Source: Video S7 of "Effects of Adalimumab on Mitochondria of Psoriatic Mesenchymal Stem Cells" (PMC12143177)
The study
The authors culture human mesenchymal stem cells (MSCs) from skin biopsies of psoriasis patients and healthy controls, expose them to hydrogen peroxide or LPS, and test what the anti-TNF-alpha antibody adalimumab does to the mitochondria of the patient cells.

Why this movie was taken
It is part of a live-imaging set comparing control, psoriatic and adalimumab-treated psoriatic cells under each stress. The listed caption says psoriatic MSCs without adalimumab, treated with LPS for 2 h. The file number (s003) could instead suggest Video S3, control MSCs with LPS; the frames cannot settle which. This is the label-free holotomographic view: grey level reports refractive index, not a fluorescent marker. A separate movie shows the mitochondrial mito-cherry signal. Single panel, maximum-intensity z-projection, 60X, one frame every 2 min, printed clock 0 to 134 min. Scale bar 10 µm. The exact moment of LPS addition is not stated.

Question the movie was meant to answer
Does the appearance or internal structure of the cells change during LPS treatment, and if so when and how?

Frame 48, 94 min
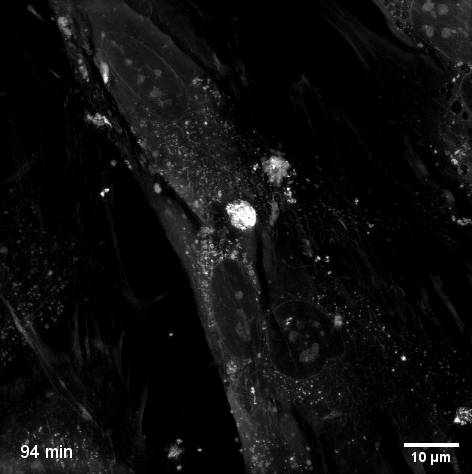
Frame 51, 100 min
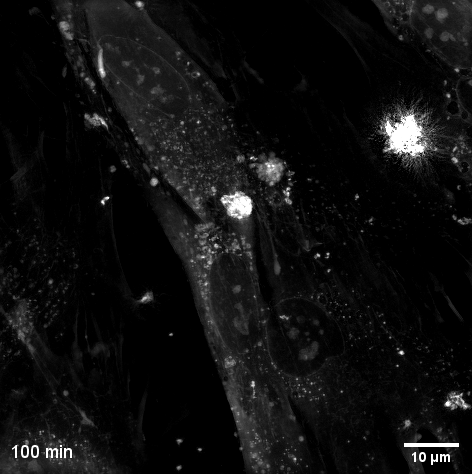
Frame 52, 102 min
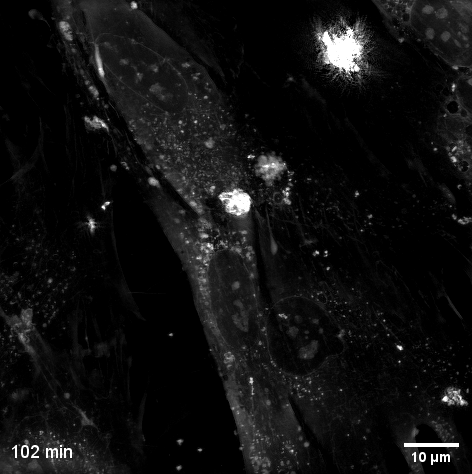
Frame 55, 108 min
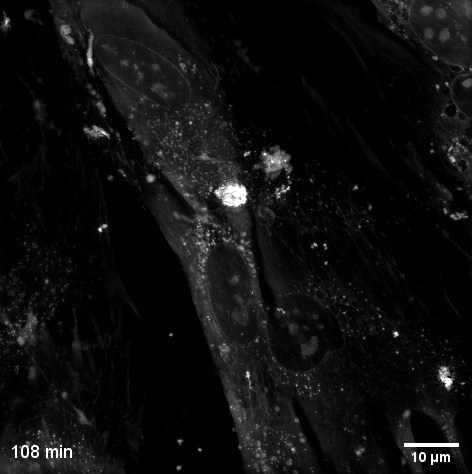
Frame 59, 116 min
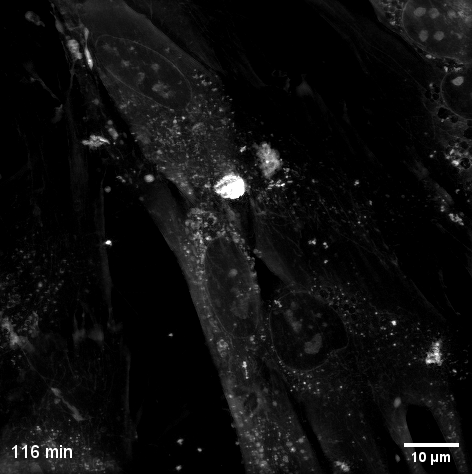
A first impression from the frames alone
A marker at the neighbour's margin reverses about 20 min before the joined cells do. Frames: a bright two-lobed speck, probably the remnant near the retraction-fibre tip, first creeps a few µm up along the gap. From about 94-100 min it travels roughly 10-12 µm the other way, slowing by about 126 min. A smaller speck in the same gap stays fixed, so this is not stage drift. The joined cells reverse in the same general direction only after about 120 min. The notes class gap specks as stationary. Inference: the neighbour's margin, or a fibre shared with the joined cells, may change pull first and the joined cells follow, as mechanical coupling through adhesions or matrix would allow. With one event the order could be coincidence.

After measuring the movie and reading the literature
Neighbour's edge turns before joined cells; cause untested
In one movie, debris on the edge of one cell turns around about 20 to 25 minutes before the cells across the gap do, but with one event nothing shows that the first change caused the second.

This is one event in one field, without force, actin or adhesion imaging, so cause cannot be tested. The timing association itself fell just short of significance (p=0.057).

The observation holds. A two-lobed speck in the gap is a single particle, followed in 64 of 68 frames. It creeps up until about 90 min, then travels 12.8 µm the other way, fastest near 106 min. Two other gap-side objects turn with it. All three have fitted turning times of 94.5 to 96.5 min; the three nuclei across the gap turn at 117.5 to 119.5 min, a lag of 21 to 25 min. Lowest points give a looser lag of 14 to 36 min. A common fitting window gives the same order. Three fixed specks exclude drift, and mitochondria in the same field turn at 116-120 min.

Brightened frames show what the speck rides on: the concave free edge of the left cell. A ruffle appears at its lower corner at 90-94 min, the edge broadens, and at about 112 min the tip folds or lets go. Objects nearest that corner travel farthest. The simplest reading is that this cell reshaped its edge and carried debris with it. That mechanism is inferred.

Whether the joined cells were pulled is unresolved. Against a pull: turning time and later speed show no overall relation to distance from the gap (113 tracks), the margin bead turns last of six objects, and four of five joined-cell objects had already lost half of their speed by 86 min. For a pull: within 22 µm of the margin, turning time rises by 2.5 min with distance, as a pull would predict, although this is near one frame and the next band breaks it. The upper nucleus had nearly stopped while the speck moved fastest. Faint strands join the sides, and their spacing holds at about 11 µm once both move. The lagged correlation is 0.9, on essentially one turn.

Reversals occur in all three other refractive-index movies measured, so a chance order is plausible. The passages read and all four figures of the paper concern mitochondria and related assays, not cell movement. In the nearest opened paper, colliding cells respond together within seconds. What is left as new is one ordered pair of turns. I put independent edge remodelling at 65% and coupling at 20%.

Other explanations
1. The neighbour changes pull and the joined cells follow (about 20%).
- For: order in 3 of 3 against 6 of 6 objects, same direction, shallow 2.5 min gradient inside 22 µm, strands, constant spacing after 118 min.
- Against: one event, p=0.057, no overall gradient, margin bead last, 4 of 5 joined objects already slowing. A 20 min delay would need yielding or signalling (inference).

2. A shared cause (LPS, temperature, slow substrate change) with different delays (about 12%).
- For: both sides end up moving the same way.
- Against: the right-cell and top-right regions show little net reversal at 118-134 min (0.021 and -0.010 µm/min). LPS timing is unknown, and there is no untreated movie.

3. A particle drifting past the lower corner at 96-102 min disturbed the edge (within the remaining 3%). It is visible in checks, but the speck had begun to turn by 92-94 min.

4. Stage drift: excluded by three fixed specks. Those specks were selected for being stable, which is enough to exclude a field shift.

5. Medium flow or different particles: made very unlikely by frame-by-frame identity and graded motion of three objects.

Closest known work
Nearest paper opened: PMC4398973, Drosophila hemocyte contact inhibition. Same: motion of two cells is linked through an intercellular adhesion, with tension build-up and release. Differs: partners respond synchronously, on a scale of seconds, during a direct collision. Left as new here: one ordered pair of reversals about 20-25 min apart across a gap, without shown contact or cause.

- PMC5299216 (opened): beads on the fibroblast lamellipodium carried by retrograde flow. Same: surface particles report edge motion. Differs: here the speck moves along a free edge and not toward a nucleus.
- PMC10482382 (abstract only): actin cables at concave edges. Same: concave edge. Differs: the abstract gives no order between neighbours.
- PMC5988567 (abstract only): adhesion disassembly in neural crest collision. Differs: direct collision.
- PMC8964583 (abstract only): force transmission through single fibroblasts under applied shear. Differs: within one cell.
- Cell coupling through a compliant substrate is a lead recalled from memory. Searches in checks did not return such a paper in a form I could open and compare.

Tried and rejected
- Stage drift: rejected, three fixed specks.
- Particle swap: rejected by viewing all 68 frames.
- Dense optical flow returned no output; block matching used instead.
- Lagged correlation 0.9 did not pass the surrogate test (p=0.057).
- Gradient test: no overall relation, but a shallow trend inside 22 µm remains. Limits: margin read by hand, patches overlap so p values are approximate, and only tracks that show a reversal were kept. The same tracks separate the gap side (96 min), so a 20 min difference is detectable; a 2 min one is not reliably so.
- Base rate: reversals at 44 grid sites in main (55 tracks), 7 in s004 (33 tracks), 7 in s002 (61) and 21 in s001 (65; shorter movie). Tracks include slips.
- Not run: order test in other fields, traction or ablation, and the gradient test without the 22-30 µm band. No tool calls remained for the last.

